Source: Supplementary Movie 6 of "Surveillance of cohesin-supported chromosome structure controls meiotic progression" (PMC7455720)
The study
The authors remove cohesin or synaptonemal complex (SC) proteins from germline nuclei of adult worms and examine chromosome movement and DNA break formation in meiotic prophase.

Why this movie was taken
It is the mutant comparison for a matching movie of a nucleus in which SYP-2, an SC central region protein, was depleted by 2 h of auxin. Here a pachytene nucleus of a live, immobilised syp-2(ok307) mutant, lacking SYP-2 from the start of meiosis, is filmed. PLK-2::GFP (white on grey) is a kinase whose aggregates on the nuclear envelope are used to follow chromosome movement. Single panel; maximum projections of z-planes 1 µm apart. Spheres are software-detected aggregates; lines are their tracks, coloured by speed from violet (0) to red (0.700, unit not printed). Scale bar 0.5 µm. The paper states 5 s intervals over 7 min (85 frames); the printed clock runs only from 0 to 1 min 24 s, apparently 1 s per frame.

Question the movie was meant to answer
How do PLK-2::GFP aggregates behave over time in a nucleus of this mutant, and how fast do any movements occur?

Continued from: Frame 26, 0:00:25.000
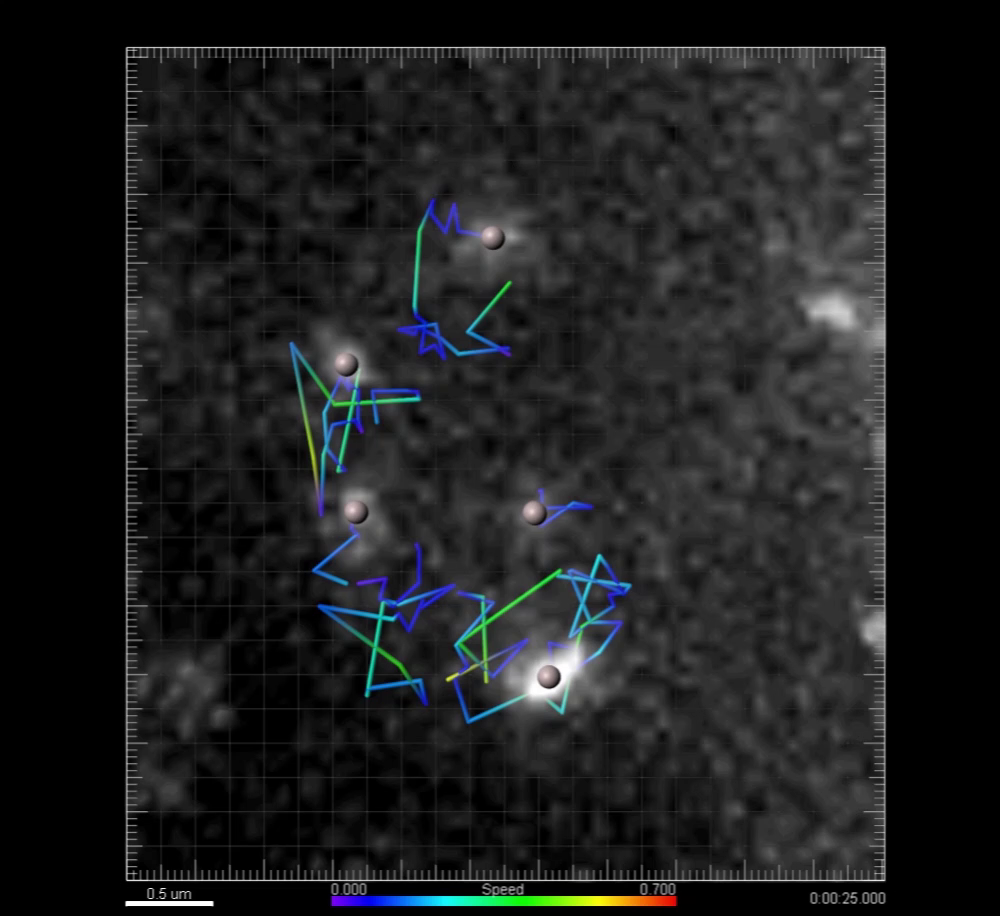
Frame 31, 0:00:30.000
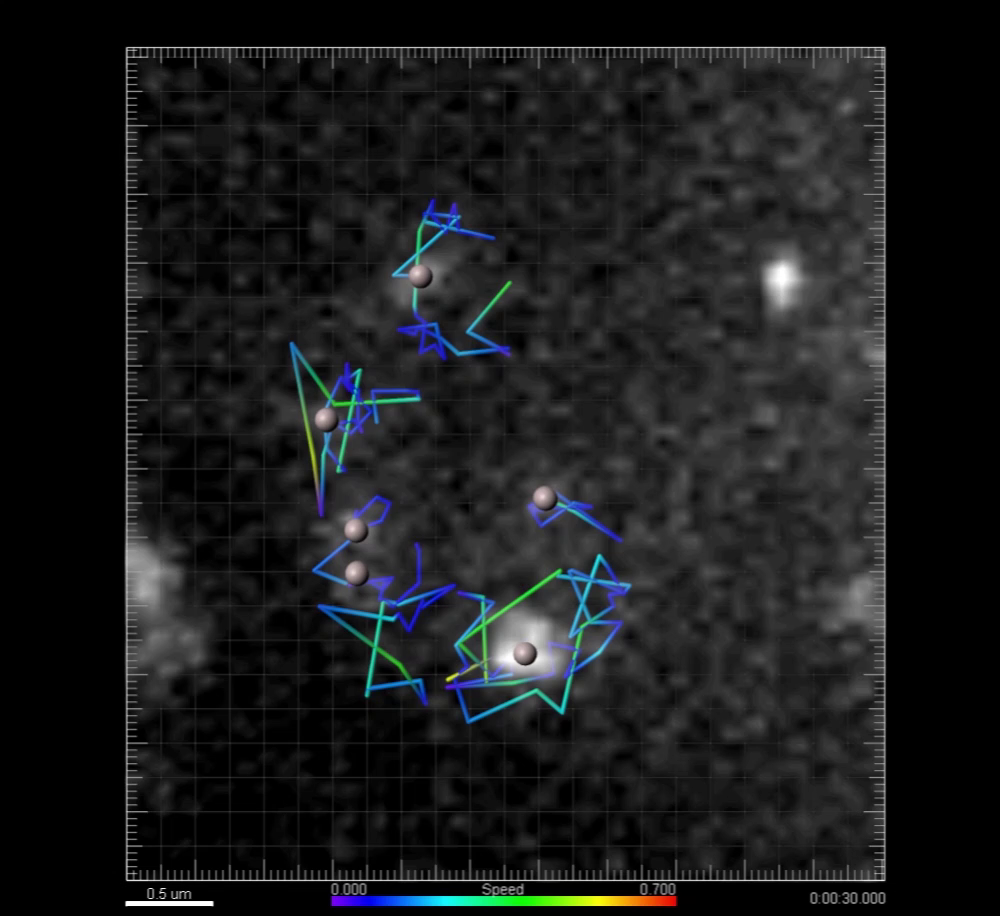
The calm spell ends and the attachments burst again, but most excursions are reversed, as if the chromosome ends were on elastic tethers. The intense group moves about 0.2 and then 0.4 µm (0.08 µm/s at 5 s per frame). At its far point its PLK-2 breaks into a lumpy, ring-like cluster, supporting the idea that several pairing centres gather here. It then jumps 0.4 µm back and merges into one broad patch. The small neighbour jumps nearly 0.5 µm in the same step as this return, then retraces its path. The other aggregates shift by 0.2 µm or less, so whole-nucleus drift explains only part of this.

In the far pair, one member jumps 0.4 and later 0.5 µm while its partner creeps, leaving them 1.0 µm apart.

The supposed remnant is repeatedly detected again, 0.25–0.45 µm from the spot that left it, and shifts partly with it. I therefore now favour a split into two attachments over a jump with leftovers, although the remnant is faint.

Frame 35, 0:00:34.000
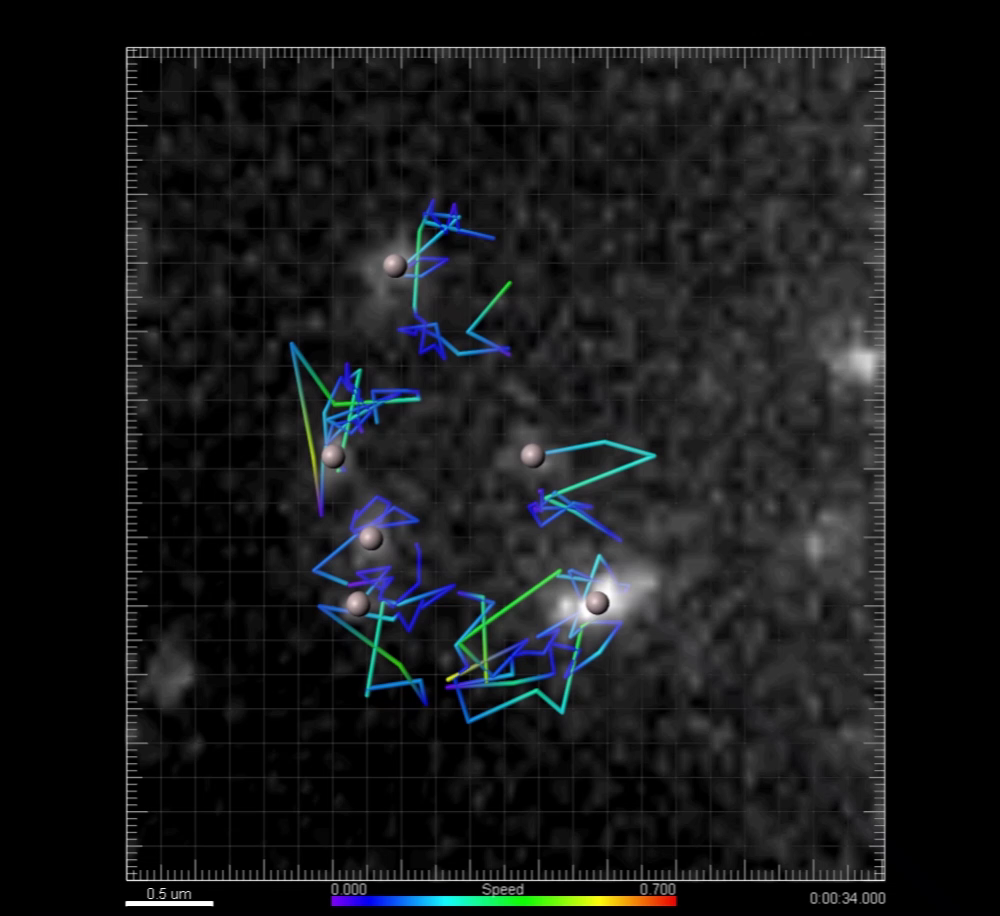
The cluster of pairing centres is pulled along the envelope as a group, its strongest sign here of force acting on it alone. The intense aggregate creeps 0.1–0.15 µm per step, blurring and then flattening, before jumping 0.4 µm (about 0.08 µm/s at 5 s per frame). Its PLK-2 then draws out into a lumpy band about 0.6 µm long, roughly along its path, probably because its ends are pulled unequally. During that jump the far pair moves less than 0.1 µm, so nuclear drift cannot explain it.

The first step differs: all five aggregates tracked through it shift the same way, by 0.1–0.65 µm, and four partly return. The nucleus probably rocked, with separate pulls adding to it. The small neighbour's 0.65 µm excursion ends on barely detectable PLK-2, so I would not trust that speed. The far pair ends 1.15 µm apart.

The remnant drops out, then returns and shifts 0.27 µm away from its presumed sister, which barely moves. This modestly supports two attachments.

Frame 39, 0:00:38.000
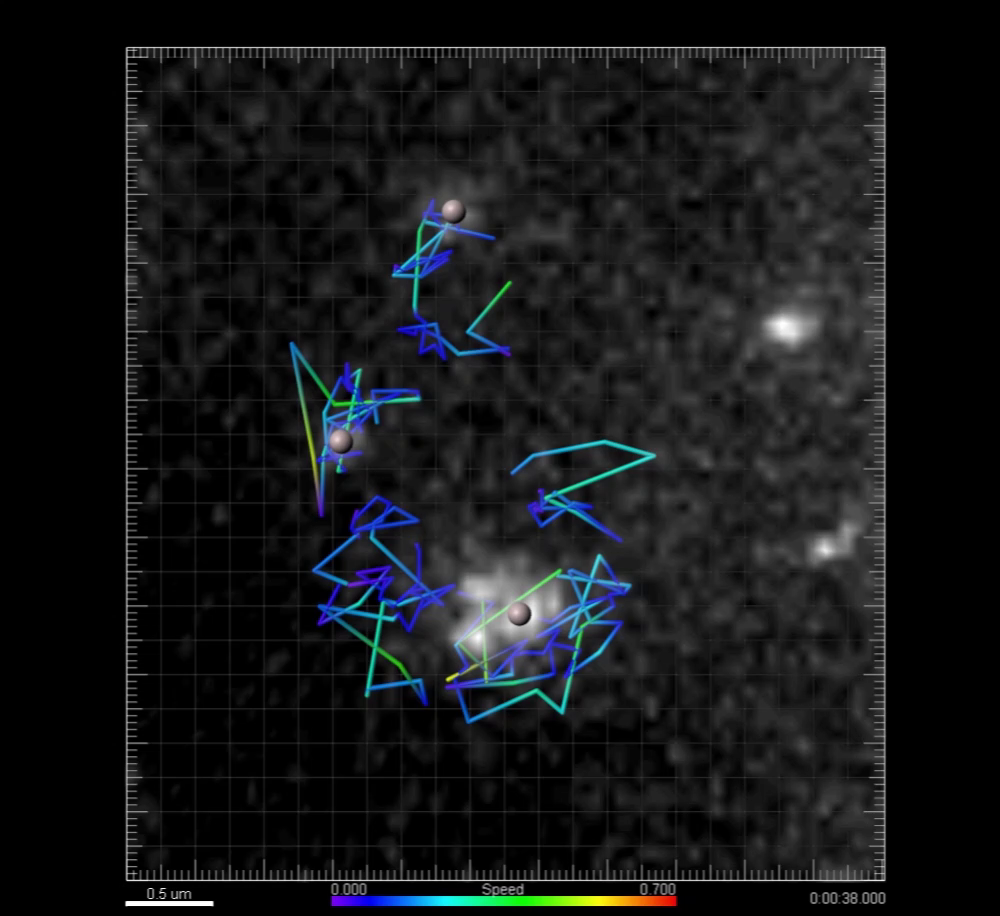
The main cluster of pairing centres is travelling back and gathering up others, so without SC this nucleus keeps regrouping its chromosome ends. The intense group covers 0.45 µm in steps of 0.2 µm or less (0.04 µm/s at 5 s per frame). In two of these it moves against the far pair, so drift is not the cause; in another, every tracked aggregate shifts the same way, probably as the nucleus rocks.

Meanwhile one of the two presumed sister attachments is lost. The software links the other across a gap to a spot 0.55 µm nearer the group, though either could be the source. Faint PLK-2 then appears between spot and group, and finally one lumpy patch about 0.65 µm wide remains. Joining seems likely, but overlap or blur could mimic it.

The small neighbour dims and disappears, by PLK-2 loss, defocus or joining. In the far pair, one member swings back and forth, jumping up to 0.4 µm (0.08 µm/s), and the gap widens from 1.15 to 1.45 µm.

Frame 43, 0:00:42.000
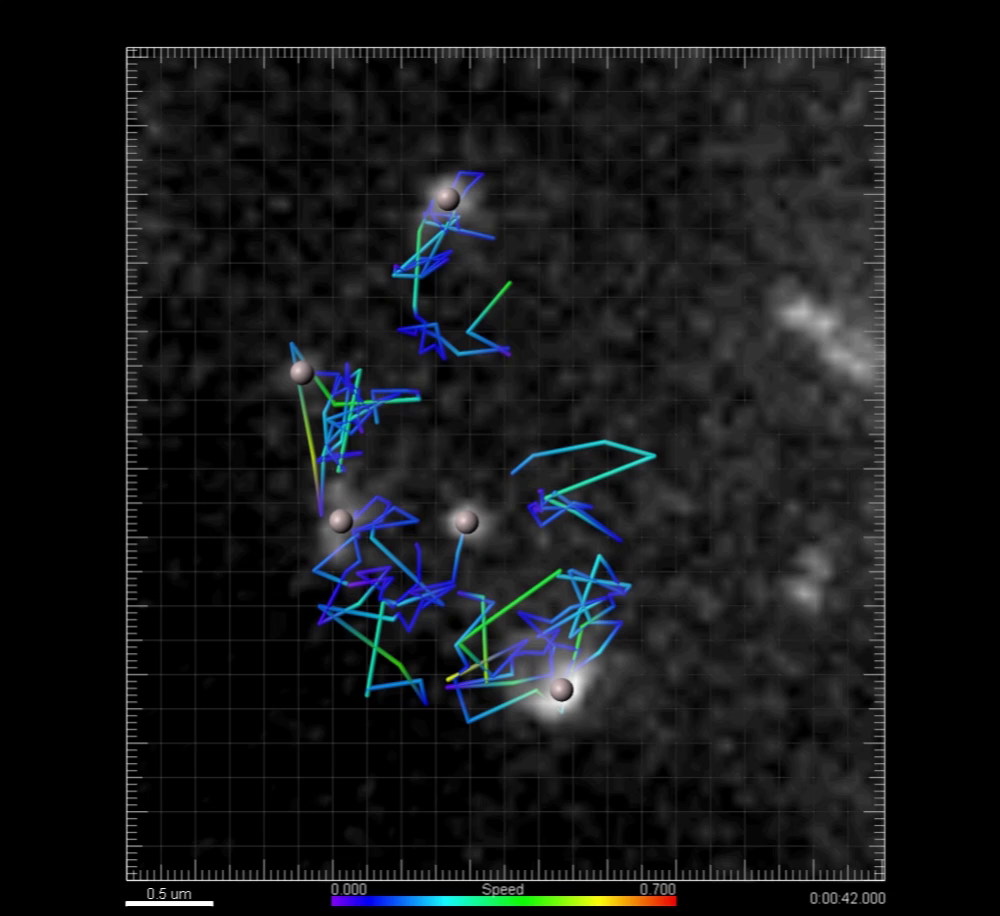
The gathering comes undone again: pairing centres leave the cluster, so joining, if it occurred, was temporary. Nothing here shows whether an SC would have held them; brief joining is also usual in wild-type early prophase. The lumpy patch first loses its spread of PLK-2 as its bright core moves 0.28 µm (about 0.06 µm/s at 5 s per frame), then creeps on and sharpens into one intense spot, 0.5 µm from its start. A small aggregate appears about 1 µm from the patch's old centre, and a step later a second becomes distinct between it and the core. Both lie where the presumed sister attachments had been tracked, which supports two attachments, although refocusing could also reveal them. Both then move away from the intense spot, by 0.25–0.35 µm, and the nearer one's gap widens from 0.7 to 1.1 µm. These opposite motions imply separate pulls or recoil, not drift.

The small neighbour stays undetected. In the far pair, one member jumps 0.3 µm and the other makes a short loop, leaving a 1.3 µm gap.

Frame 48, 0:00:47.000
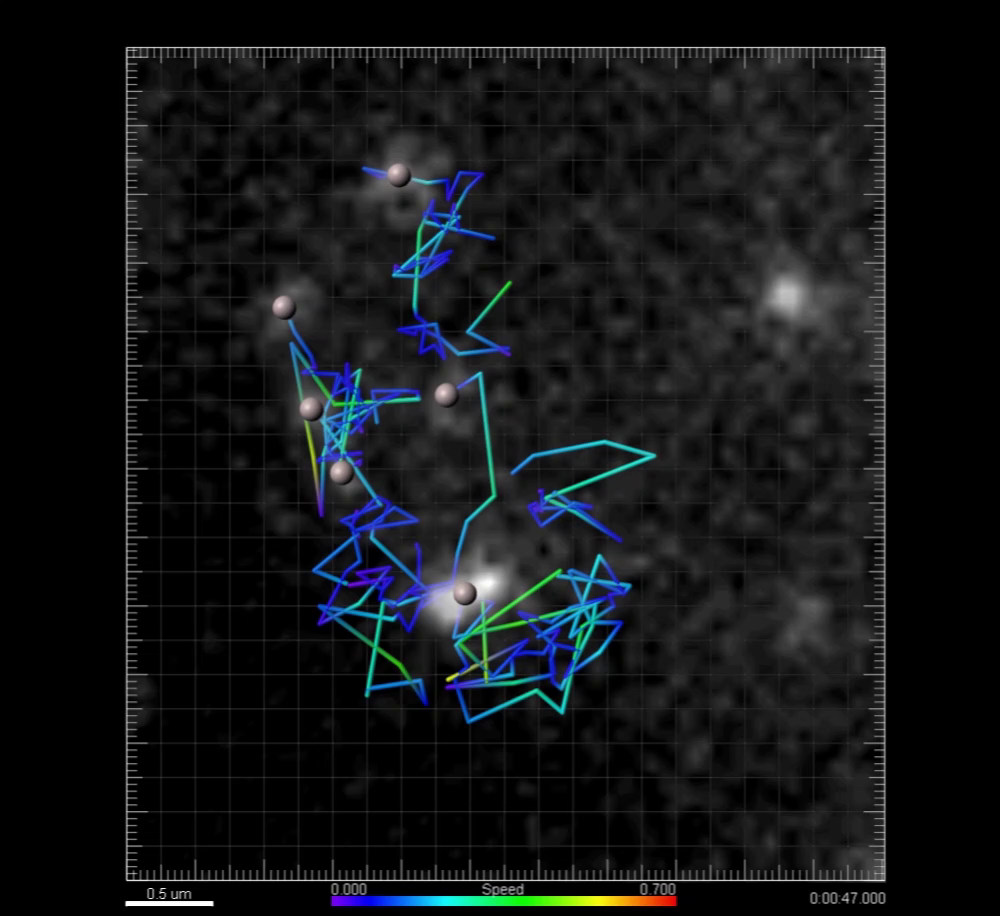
The main cluster of pairing centres makes its longest sustained run yet, so this nucleus's movement machinery shows no sign of shutting down. The group jumps 0.4 µm, pauses, then turns sharply and travels 0.45 and 0.37 µm (0.09 and 0.07 µm/s at 5 s per frame), ending about 0.75 µm from its start. Its PLK-2 becomes broad and dim along the way, then brightens into a lumpy, elongated patch. Ends probably spread under unequal pulls and regathered, although defocus and motion blur could contribute. The first jump includes some shared rocking, but during the turn one far-pair member barely moves while the other jumps nearly 0.4 µm, showing separate forces.

The central presumed sister is linked across a missed detection to faint PLK-2 about 0.7 µm away, so its path is uncertain. The other dims, moves toward the far pair, then gives two weak detections, possibly a split or noise. The far pair narrows from 1.3 to 1.0 µm.

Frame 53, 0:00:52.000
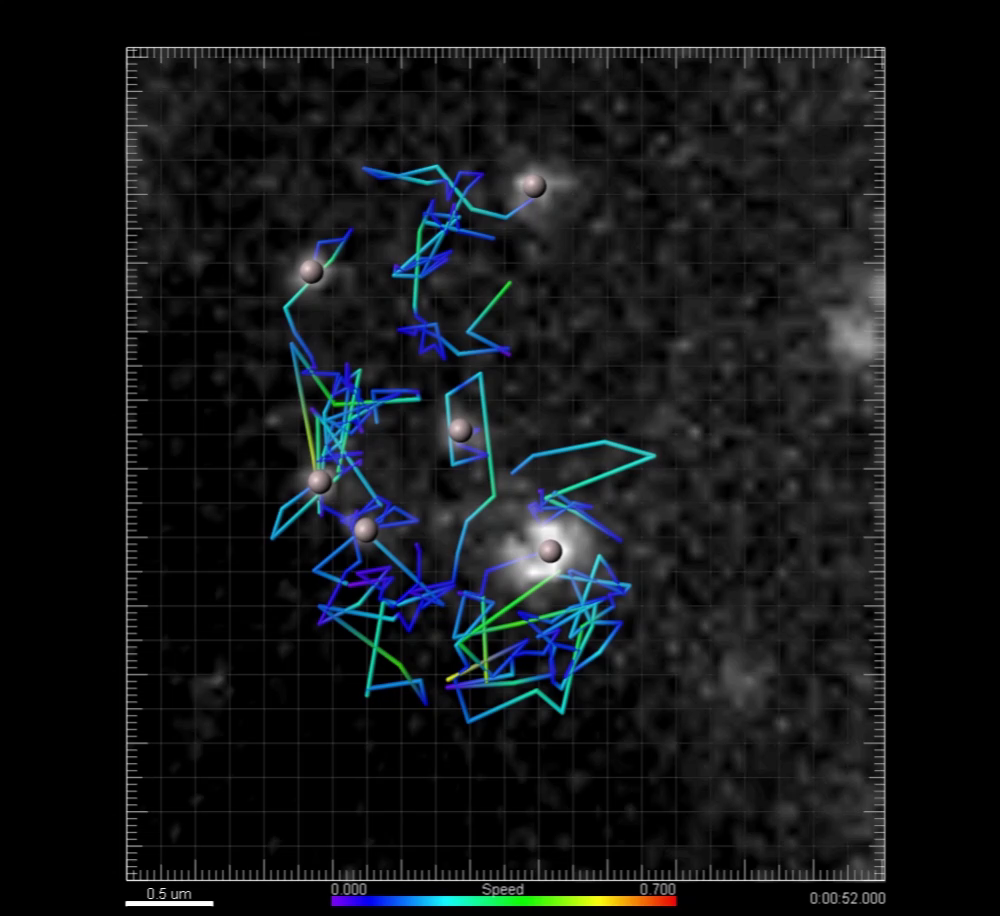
The far pair shows that attachments can be pulled steadily as well as in jerks. One member makes a persistent run of about 0.8 µm, in four steps of 0.2–0.33 µm (up to 0.07 µm/s at 5 s per frame), then nearly stops, as if dynein kept pulling before letting go. Its partner jumps 0.4 µm toward it, then turns back, so the gap goes from 1.0 to 0.7 to 1.4 µm: another approach that does not hold.

The main cluster moves more gently, 0.55 µm overall in steps of 0.2 µm or less. Its PLK-2 tightens into an intense spot, then spreads into a lumpy patch, so its ends probably loosened again, or moved through focus. The central aggregate first jumps 0.4 µm toward it as the far partner goes the opposite way, which rules out simple drift.

The two weak detections both shift about 0.5 µm, and PLK-2 later forms two distinct neighbouring spots, so noise, suggested earlier, is now less likely; their tracks may be swapped.

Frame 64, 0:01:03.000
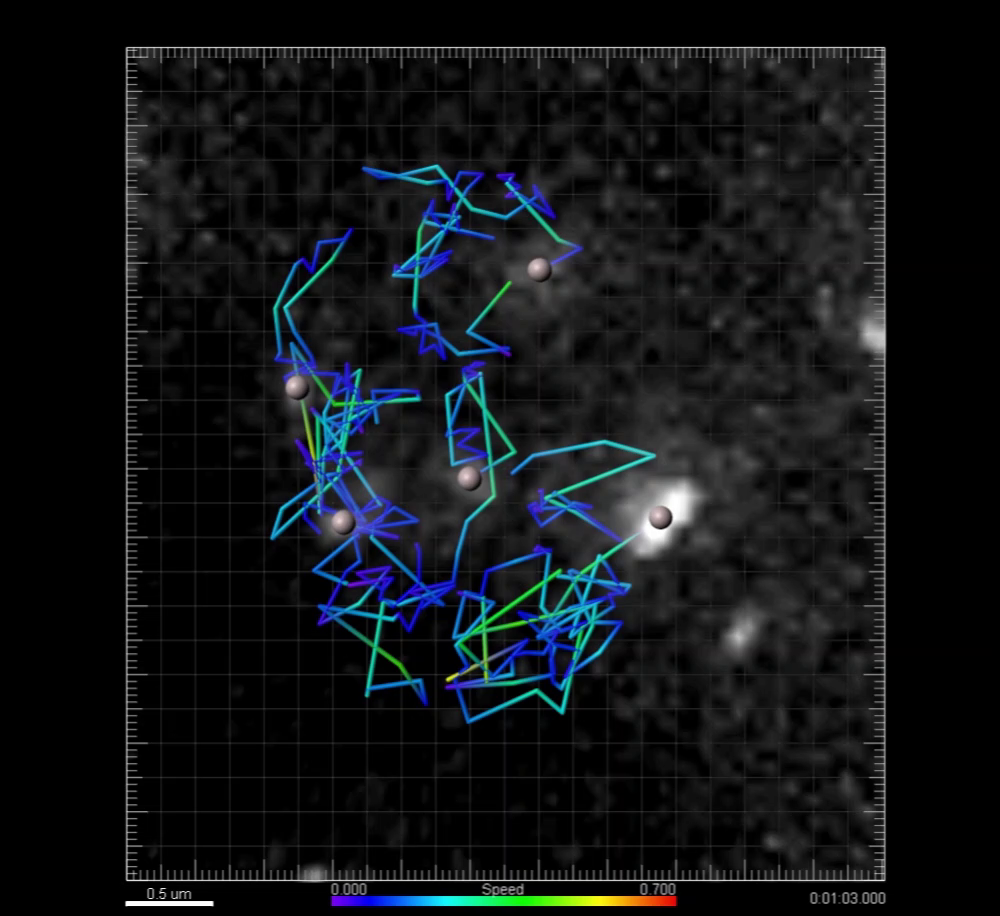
The cluster of pairing centres makes its longest directed run so far, so its movement machinery remains active late in the recording. The cluster first wanders away from the far pair and back and forth in moves of up to about 0.3 µm. It then turns and travels roughly 1 µm in three steps of about 0.4, 0.25 and 0.3 µm (mean 0.065, peak 0.09 µm/s at 5 s per frame) and stops abruptly. Midway its PLK-2 stretches into a band about 0.6 µm long along the path, then condenses into an intense, elongated spot. Linked ends probably spread under a directional pull and then caught up, though blur may contribute. One far-pair member barely moves during this run, so drift cannot explain it.

That member had earlier run 0.5 µm in two steps and stopped; its partner later jumps about 0.45 µm. Their gap goes from 1.4 to about 1.8, then 1.55 µm. The central aggregate jumps 0.3 µm, rests, then jumps 0.5 µm (0.10 µm/s).

The two weak neighbours alternate between one and two detections, ending as one, so overlap or failed detection remains possible.

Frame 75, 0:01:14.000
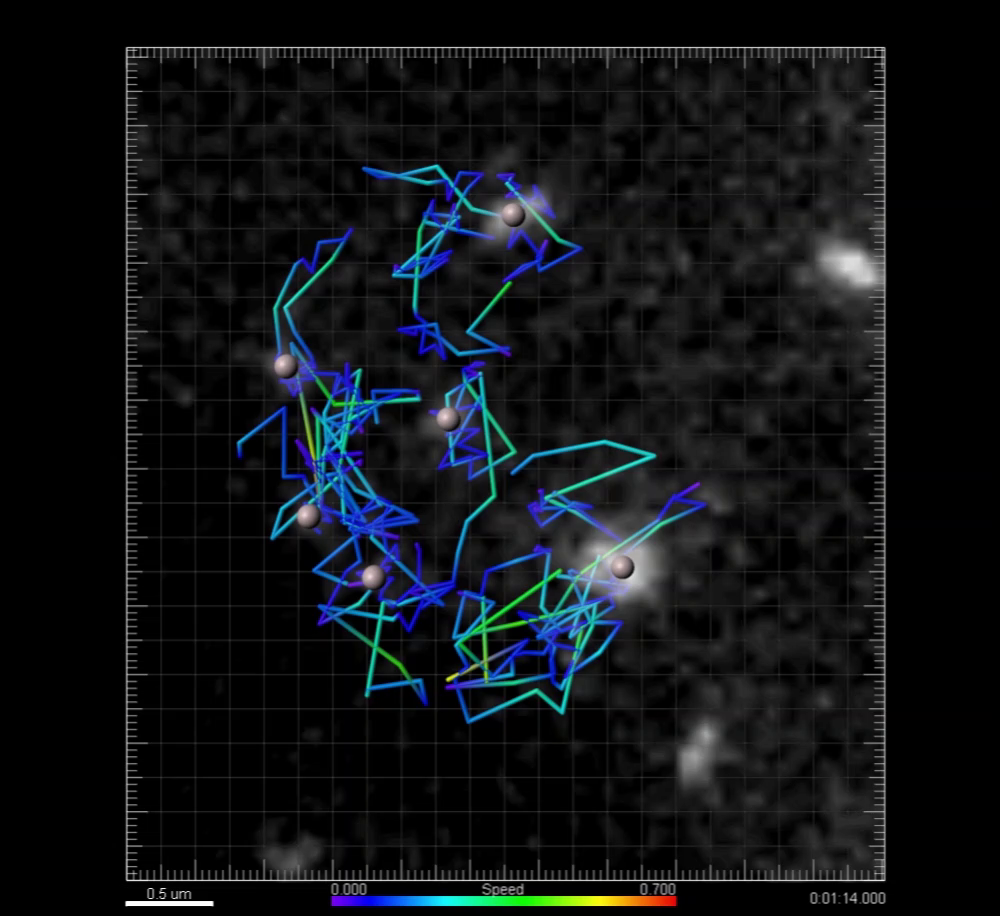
The main cluster's long run is not kept: its chromosome ends reach a limit and return, as if dynein pulls them out and tethered chromosomes or an opposing pull bring them back. The intense aggregate pauses, creeps out to 0.25 µm beyond its start, then returns about 0.55 µm in two steps (roughly 0.06 µm/s at 5 s per frame) and almost stops. PLK-2 trails behind it during the return, then rounds up, suggesting that lagging ends rejoin. The central and one far-pair aggregate meanwhile move the opposite way, so drift cannot explain it.

The far pair wanders in short reversals; its gap ends where it began, about 1.55 µm, with one member displaced by 0.35 µm. A faint aggregate appears near one member, comes within 0.25 µm of it in projection, then leaves to 0.85 µm, an approach that does not last. It is followed repeatedly alongside the weak neighbour, which favours two attachments there, though its PLK-2 is barely above background.

The machinery still works, but more gently: most steps of the cluster and far pair are now near 0.1 µm (0.02 µm/s). In other work, aggregates in killed worms appear to move at up to 0.04 µm/s (PMC2991264), so only the larger steps count clearly as pulling.

